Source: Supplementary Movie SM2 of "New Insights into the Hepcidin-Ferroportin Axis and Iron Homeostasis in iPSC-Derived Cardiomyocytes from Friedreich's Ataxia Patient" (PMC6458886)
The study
The authors turn human induced pluripotent stem cells (iPSCs) from one healthy person and one patient with Friedreich's ataxia (FRDA, caused by expanded GAA repeats in the frataxin gene) into cardiomyocytes with the GiWi protocol, and use them to study how heart cells handle iron.

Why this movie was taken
It is part of the basic description of the differentiated cultures. It shows a living culture derived from the FRDA patient's iPSCs; a companion movie, SM1, shows the healthy control. There is a single panel, which looks like unstained transmitted light, with no fluorescent marker mentioned or visible. No scale bar or clock is visible in the frames supplied, and the magnification, frame interval, culture day and real duration are not stated in the text. About half of the 598 frames are duplicates.

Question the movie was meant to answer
Is there any movement in the patient-derived culture, where is it, and how does its timing compare between different areas of the field?

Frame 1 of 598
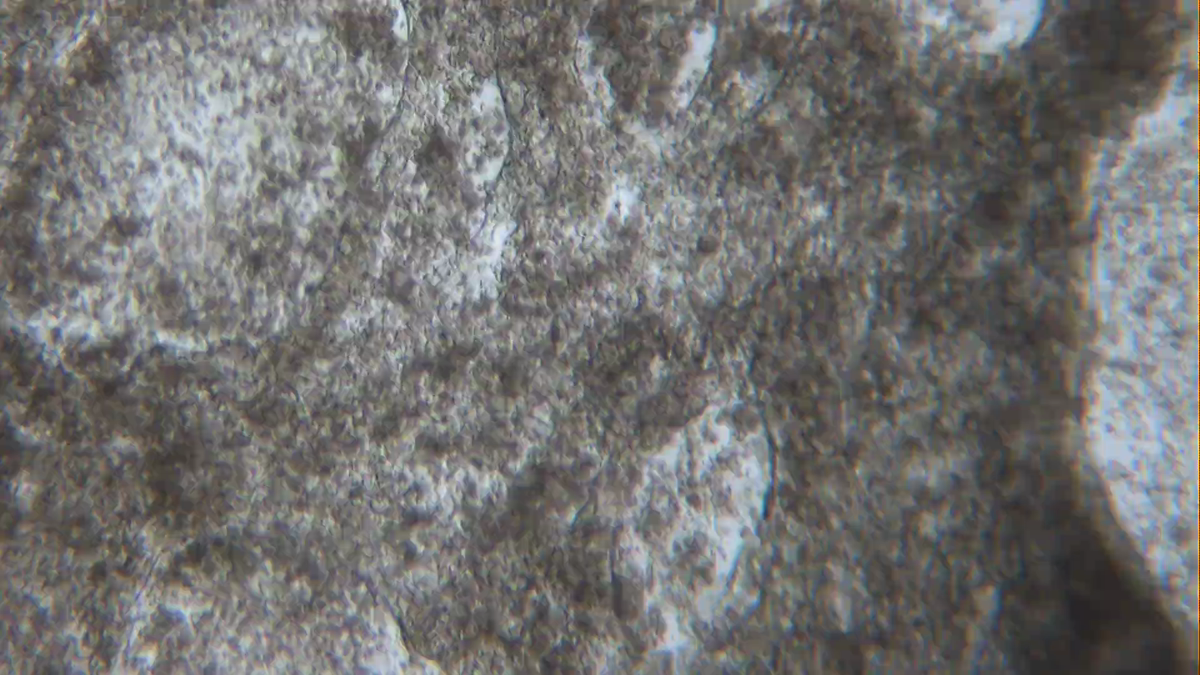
The patient's iPSC-derived culture has grown into a dense, continuous tissue, which is what lets cardiomyocytes pull on one another and beat together. GiWi differentiation activates Wnt signalling to make mesoderm, then inhibits it to steer cells toward a cardiac fate. In such cultures, spontaneous depolarisation opens L-type calcium channels, calcium released from the sarcoplasmic reticulum lets myosin pull on actin, and gap junctions pass the excitation to neighbours. Non-muscle cells usually remain among the myocytes, and without a marker I cannot tell them apart here.

Low frataxin impairs mitochondrial iron-sulfur cluster assembly, and so potentially the ATP supply for contraction and calcium pumping. The movie asks something simpler: whether this tissue moves, where, and whether its regions move in time with each other.

The granular, crowded cells absorb and scatter light, so the darkest parts are probably multilayered. The tissue is thickest along a rounded border, beyond which lies a much thinner, more transparent area. Inside the sheet, paler patches with sharp curved margins suggest thin spots, folds or fluid-filled spaces; such margins should reveal any pull from surrounding cells. One still frame cannot say whether the tissue is contracted, relaxed or quiescent, so it serves as a positional reference only.

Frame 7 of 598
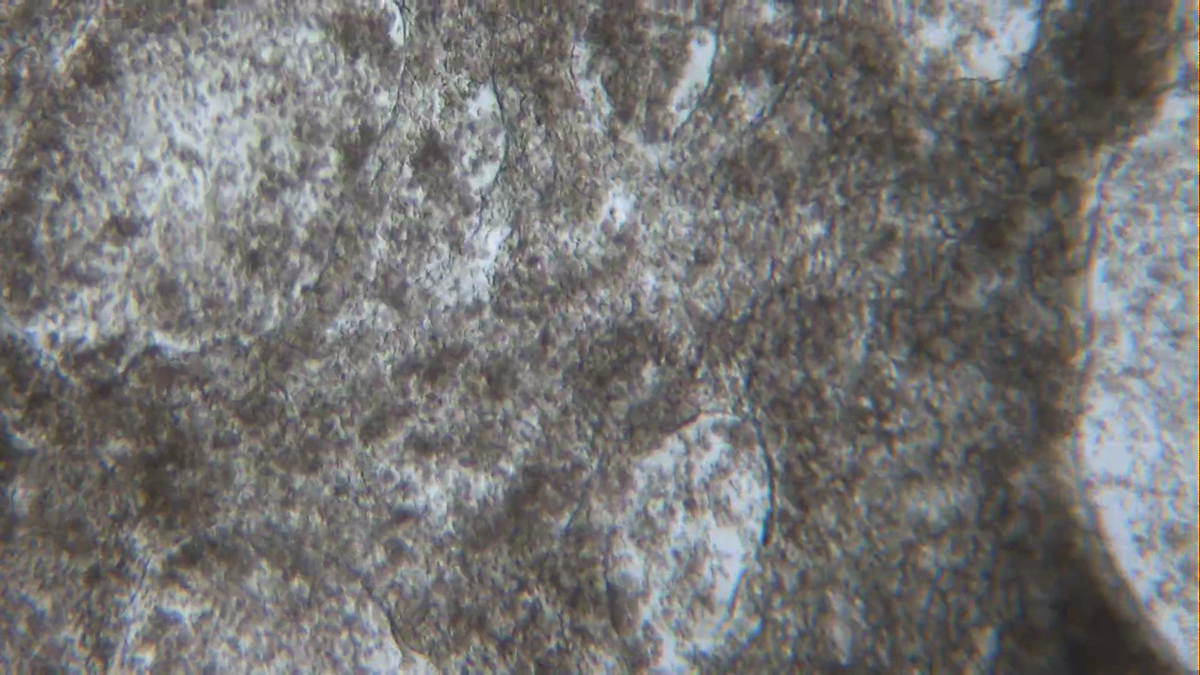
The patient-derived tissue moves in two ways, most likely because cardiomyocytes in different parts of the sheet are changing length at different times. Next to the thick border, granular landmarks slide along the border quickly, slow down and reach the end of that slide by about frame 6. This tissue spreads by about 4% in area as it slides, so it is more likely being re-lengthened by recoil or an outside pull than shortening itself.

Deeper in the sheet, an inward pull begins before the border follows it. The dark tissue beside the broad pale area goes first and becomes about 2% smaller, then the tissue between there and the oval, while the border has only started to draw inward. Shortening that begins in the interior would give this order.

The oval slides about a quarter as far as the tissue near the border, and the broad pale area stays in place, so the sheet is deforming rather than the whole dish shifting.

Displacement alone does not show which cells generate force, and one stroke cannot establish a rhythm.

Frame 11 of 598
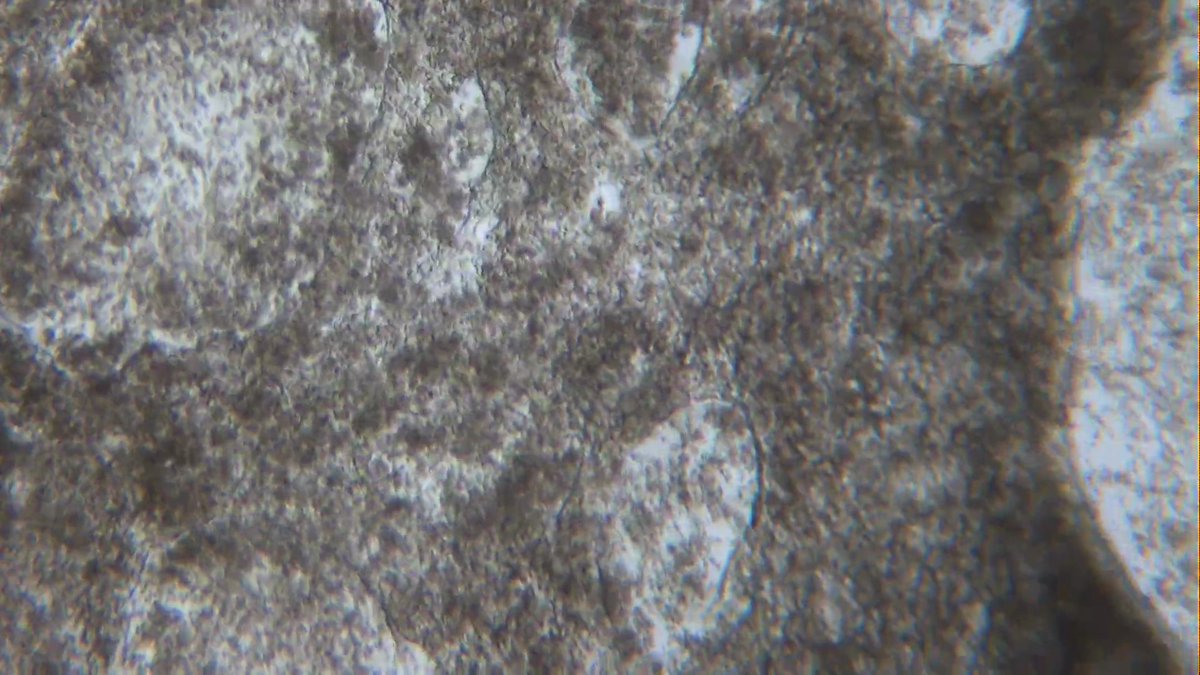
The inward pull now takes in the whole moving sheet, most likely as cardiomyocytes in the interior shorten and draw the border after them. The tissue between the broad pale area and the oval reaches its innermost position at about frame 11 and has lost about 4% of its area, while the thick border is still on its way in. The slit-like gaps and oval are carried in the same direction, and the broad pale area stays almost fixed, so the strip beside it is compressed. This makes it a plausible site of active shortening.

The slide along the border has also turned round. Tissue near the border now travels back the way it came, about twice as far as the oval or the interior, so the earlier levelling-off was the end of that slide rather than a held contraction.

The interior leads and the border lags in the inward pull. That delay could reflect excitation spreading outward, slack being taken up, or a slow viscous response of passive tissue, and motion alone cannot separate them.

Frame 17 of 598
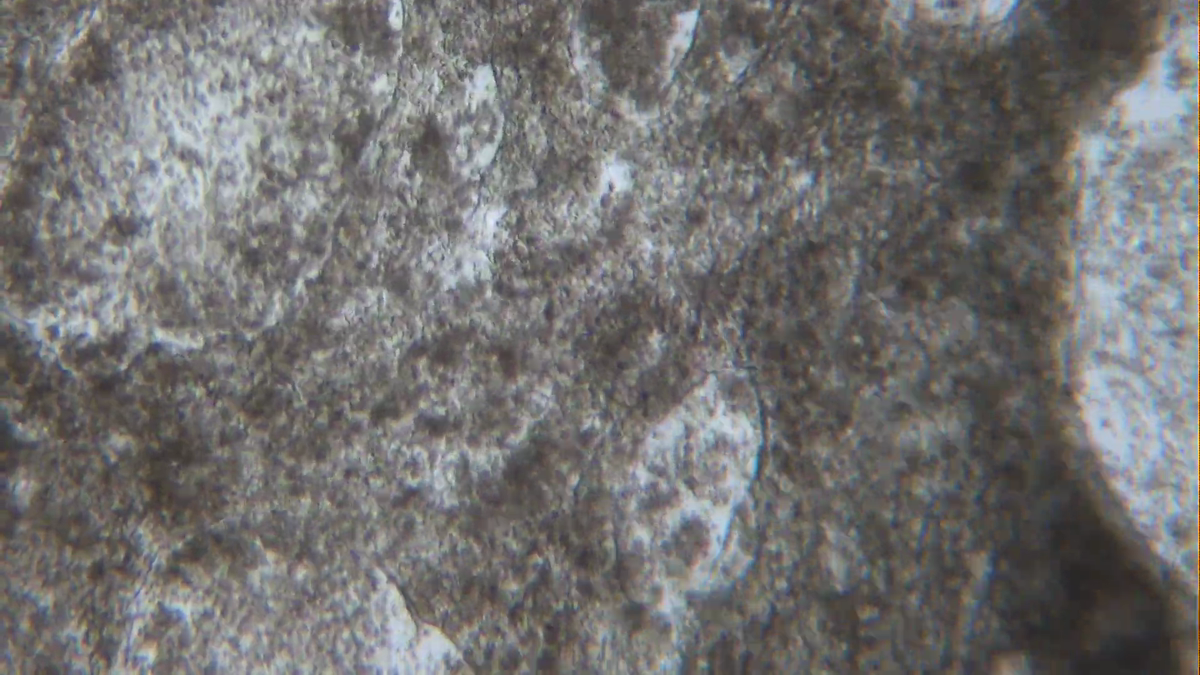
The interior of the patient-derived tissue lets go of its inward pull first, and the border follows about three frames later. The tissue beside the oval turns outward at about frame 11 and has recovered most of its travel by frame 17, whereas the thick border is still moving inward until about frame 14 and has given back only about a third. The strip I described as compressed is therefore widening again along the inward axis, as expected if calcium falls and cross-bridges detach there.

The slide along the border continues and is fastest around frames 14 to 17, largest near the border, smaller at the oval and nearly absent in the broad pale area. Near-border tissue loses about 6% of its area over this interval, so muscle there, or pulling on it, is probably shortening while the interior releases. The round pale patch beside the border is carried partly out of view, so some pulling cells may lie beyond the field.

Structures in the thin area move little as the border passes them, so the thick tissue is only loosely coupled to that layer. Regions move out of step here, but more cycles are needed to call this a regional delay.

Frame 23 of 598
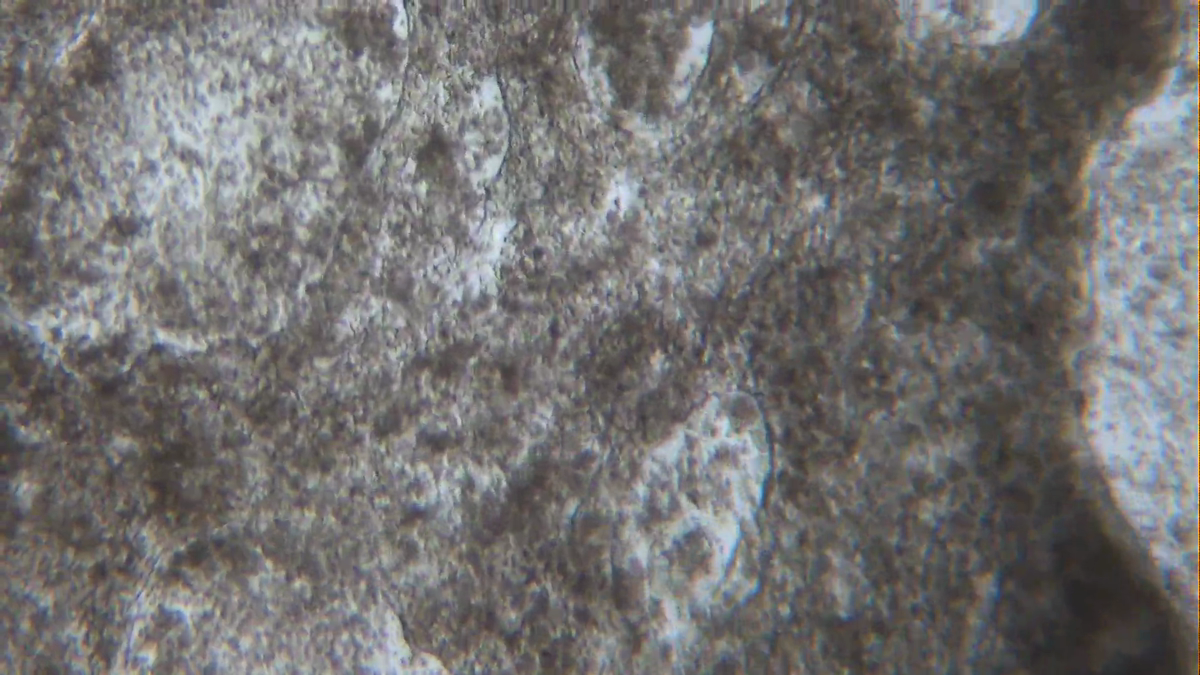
The sheet now reverses its slide along the border and opens out again, which most likely is relaxation: SERCA and the sodium-calcium exchanger clear cytosolic calcium, cross-bridges detach, and elastic recoil carries the tissue back. The near-border tissue is at its most compact around frames 18 to 20 and then spreads, and the interior spreads with it. The thick border advances toward the thin area, while the round pale patch beside it comes back into view.

The turnaround is not simultaneous. Tissue between the broad pale area and the oval reverses its slide at about frame 16, the oval at about 18 and the border at about 19. Along the inward axis the interior is already back at its starting position and nearly still from about frame 19, while the border is still moving outward. The border therefore trails the interior in both movements, and the broad pale area barely moves.

The near-border slide seems to start slowly because it is turning round within this interval. An opposing pull from cells elsewhere could also move the tissue this way, and one cycle does not establish a rhythm.

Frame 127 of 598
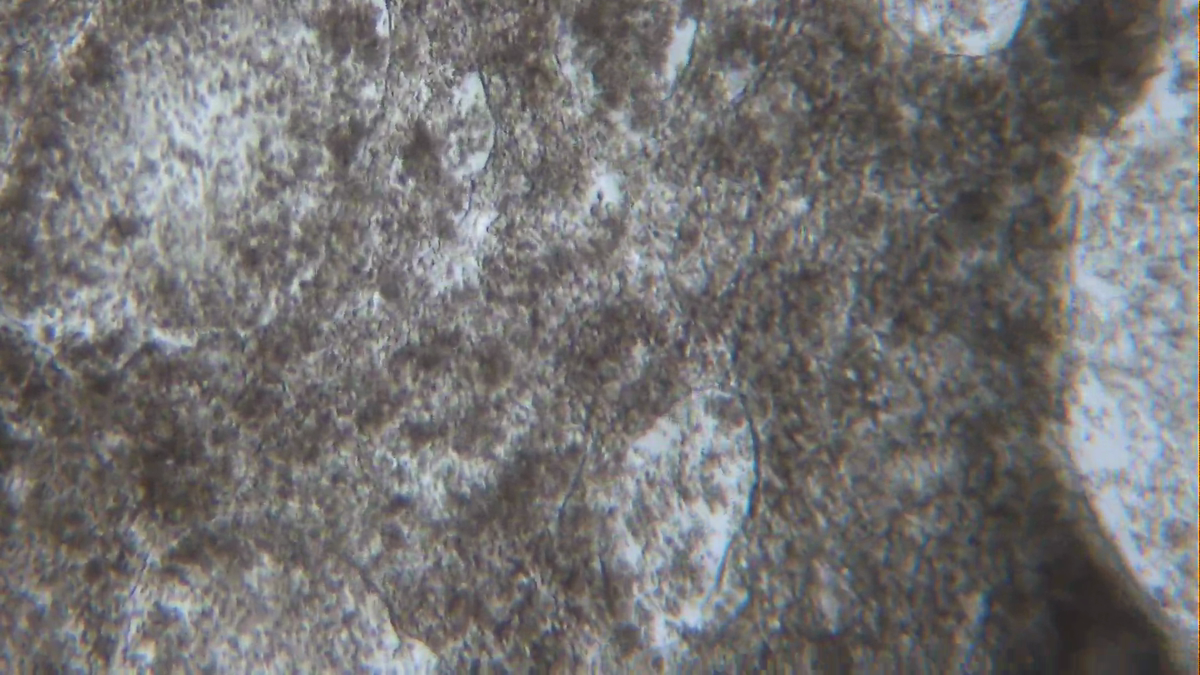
The patient-derived tissue is beating rhythmically. About every 23 frames its border, oval patch and slit-like gaps return almost to where they began, a closed cycle best explained by repeated calcium-triggered shortening and relaxation. Between beats the sheet keeps its shape, so the displacement since the last note is mostly a difference in phase.

Tissue near the border traces a loop. It sweeps one way along the border in about 10 frames, and the border reaches furthest outward about midway through. It then goes back in about 13, drawing inward for the first part of that return. The near-border tissue loses about 8% of its area during the slower return and regains it during the sweep, so the sweep still looks like relaxation or recoil although it is the faster stroke. A pull by muscle outside the field could also produce it.

The regions share one rhythm but not one phase. In each cycle the tissue beside the oval is drawn furthest inward about three frames before the border, an eighth of a beat or slightly more, which fits contraction or its mechanical effect passing from interior to border. The broad pale area stays almost still. Without a clock I cannot give a beat rate.

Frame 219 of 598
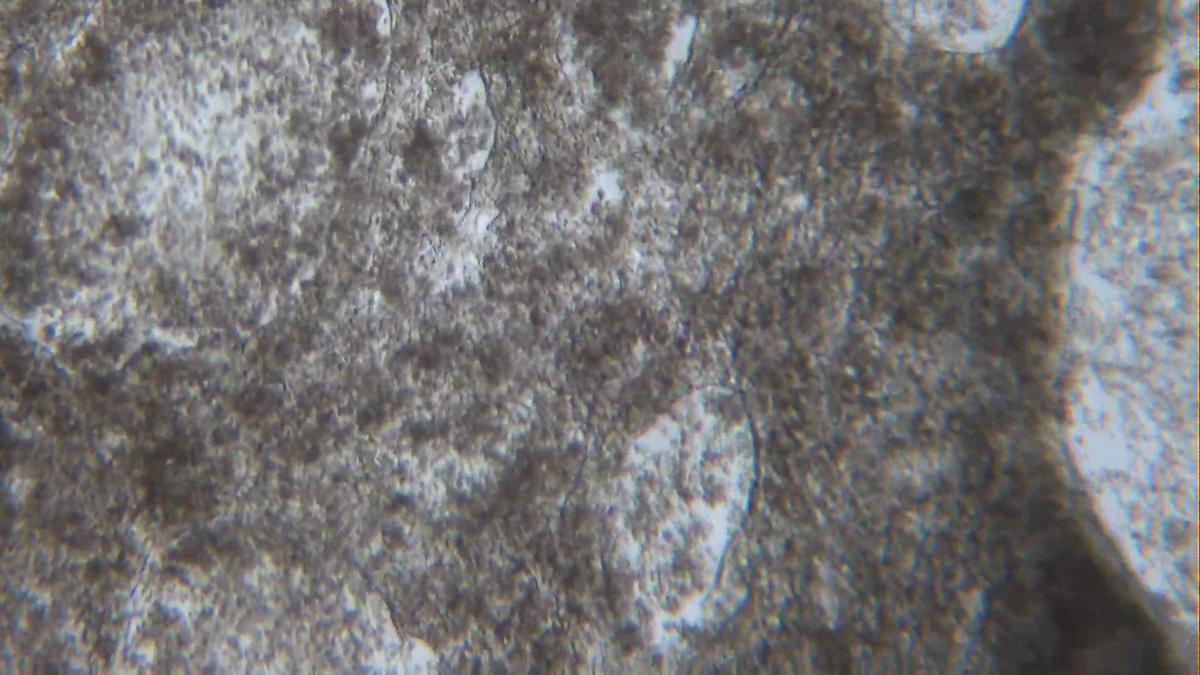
The patient-derived tissue keeps beating with the same period and along the same loop, so its pacemaking and mechanical coupling are steady over four more cycles. The border, oval patch and slit-like gaps again nearly regain their positions after about 23 frames, with no loss of travel. Probably the same cells still lead and excite the same muscle.

Near the border, the lengthwise sweep takes about 10 frames, and the tissue then lingers near its far end for about 5 as it turns round. It is most spread out there, while the dark tissue beside the broad pale area is already being drawn inward. The pause is therefore unlikely to be held tension in the near-border tissue. It looks more like late relaxation there, overlapping the start of the next contraction deeper in the sheet.

The oval follows the border's lengthwise turns within a frame or so, but the interior again completes its inward pull about three frames before the border. The delay is small against the beat and the same each time. The broad pale area still barely moves, which could mean it is non-contractile or simply anchored.

This steadiness does not test the effect of frataxin deficiency, which needs the control.

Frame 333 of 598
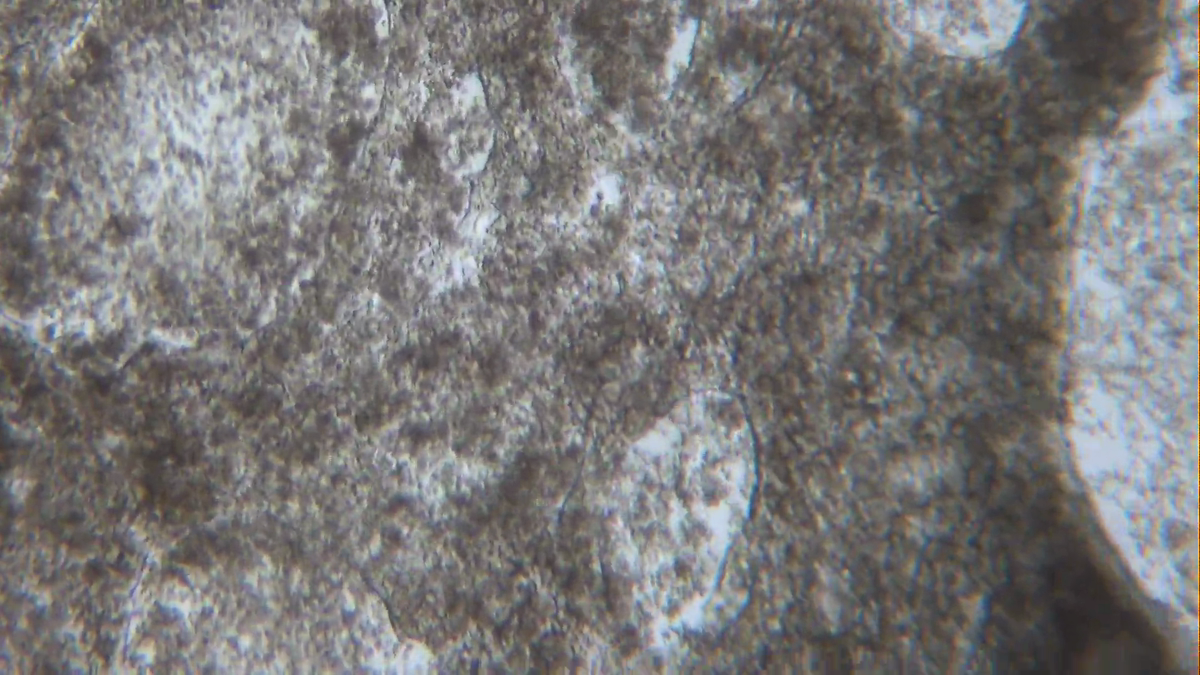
The patient-derived tissue goes on beating without visible change in rhythm or reach. The 114 frames since the last note fit five cycles of about 23 frames, and the border, oval patch and slit-like gaps are almost back where they were. The sheet shows no new tear, detachment or creep, so its attachments are probably bearing the repeated load.

The beat is asymmetric near the border: the lengthwise sweep takes about 10 frames and the return about 13. Speed alone might suggest that the sweep is contraction, but the near-border tissue opens out during the sweep and becomes most compact at the end of the return. Contraction during the return, followed by brisk elastic recoil, fits better, with a pull from beyond the field as the alternative.

The interior is again drawn inward and released before the border, and the broad pale area barely moves. Beat intervals vary by no more than a fraction of a frame. Other Friedreich's ataxia iPSC-cardiomyocytes had more variable beating and smaller calcium transients than controls (PMC5472743), so this short stretch shows no such irregularity but cannot exclude it. Glycolysis is a major energy source for immature cardiomyocytes (PMC6769886), which could mask a mitochondrial energy deficit.

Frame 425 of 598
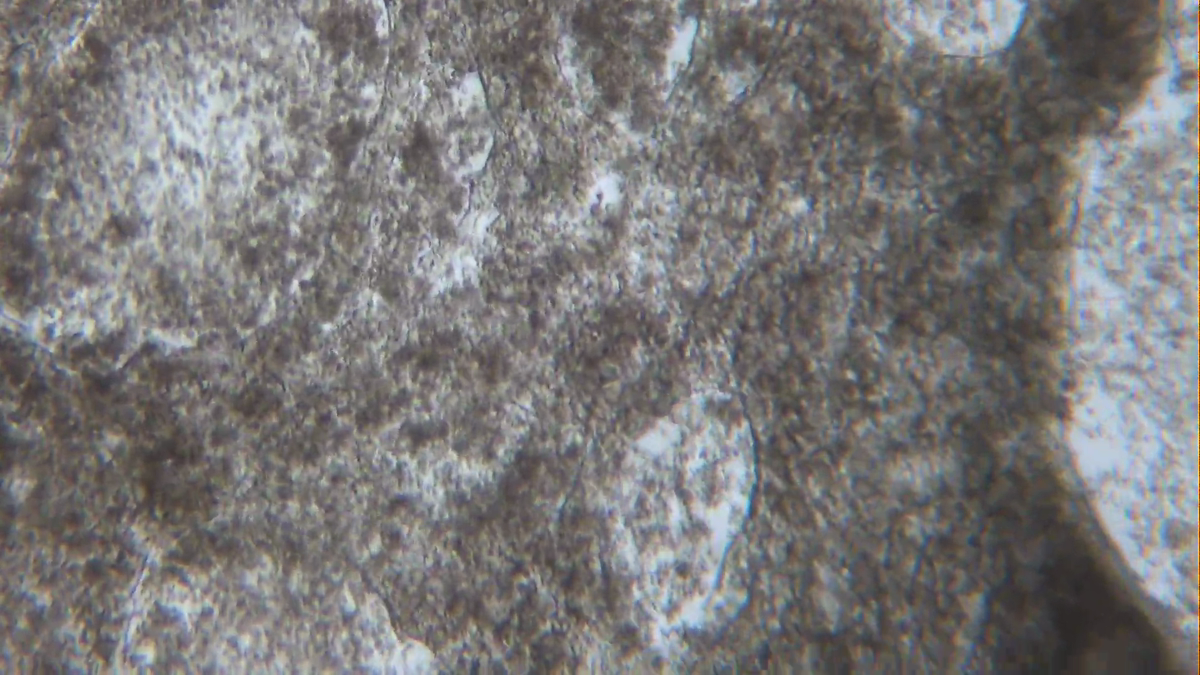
The patient-derived tissue keeps its pacemaking and coupling: the 92 frames since the last note fit four cycles of about 23, after which the border, oval patch and gaps are almost back where they were. I see no lasting drift, tear or weakening of the stroke.

The return near the border has two parts. It starts slowly while the interior is being pulled inward, then nearly doubles its speed as the interior lets go and the near-border tissue shrinks fastest. The slow part may therefore be the border being towed by muscle deeper in the sheet, and the fast part a later contraction of muscle near the border or just beyond the field. A passive sheet of uneven stiffness could also respond in two steps.

Tissue near the border has no long rest before the next sweep, whereas the tissue beside the oval is nearly still along the inward axis for several frames before it is pulled again. The oval also loops, reaching furthest outward around mid-to-late sweep and turning round lengthwise close in time to the border. The broad pale area barely moves.

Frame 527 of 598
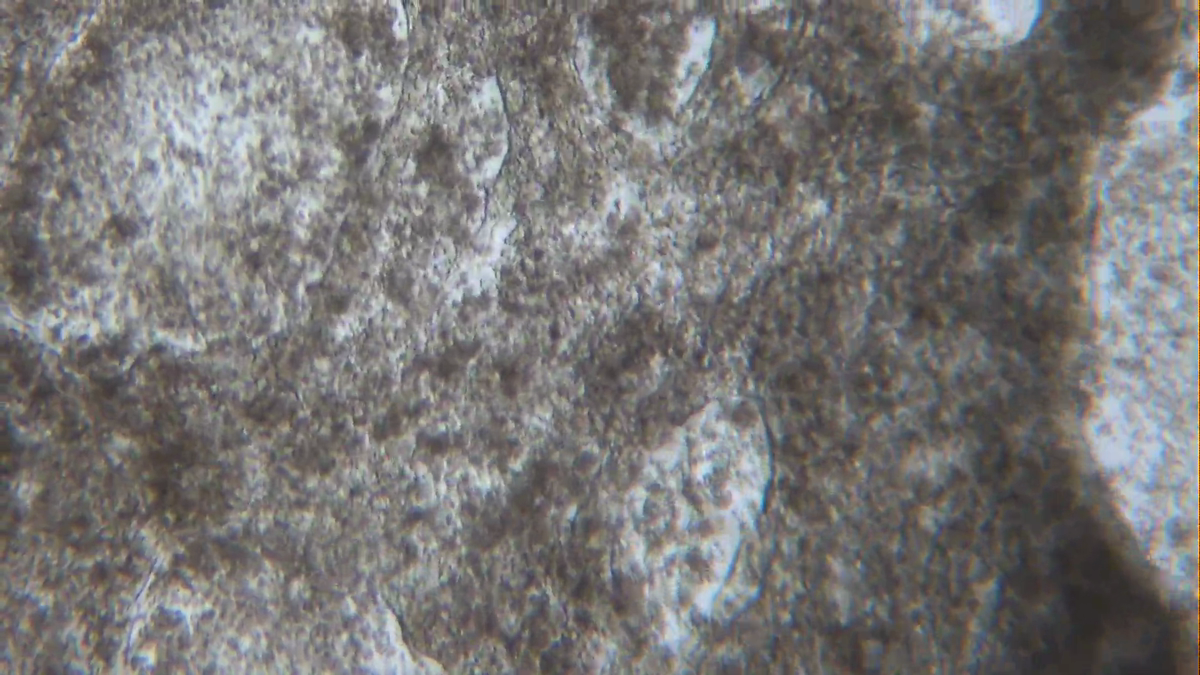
The patient-derived tissue goes on beating without visible weakening. Its position at the last note recurs about 91 frames later, and the current frame lies roughly half a beat further on. The border's outward shift since then, and that of the oval and gaps, is therefore phase rather than lasting stretch, so pacemaking and recoil remain stable over this recording. One beat arrives almost a frame early, but the whole sheet jumps a double step there, so this is a skipped frame and not an arrhythmia.

The cycle again pairs a brisk lengthwise sweep with a return that starts slowly. The border is drawn inward through about the first two-thirds of the return, then moves outward while the lengthwise return is still running. The inward pull therefore ends earlier than the lengthwise one, as expected if muscle along two axes contracts and relaxes at different times. Uneven stiffness could produce the same loop.

The interior reaches its innermost position about three frames before the border in each of these beats. A consistent mechanical delay is therefore present, although it need not be a conduction delay. The oval and border turn round lengthwise almost together, and the broad pale area barely moves.

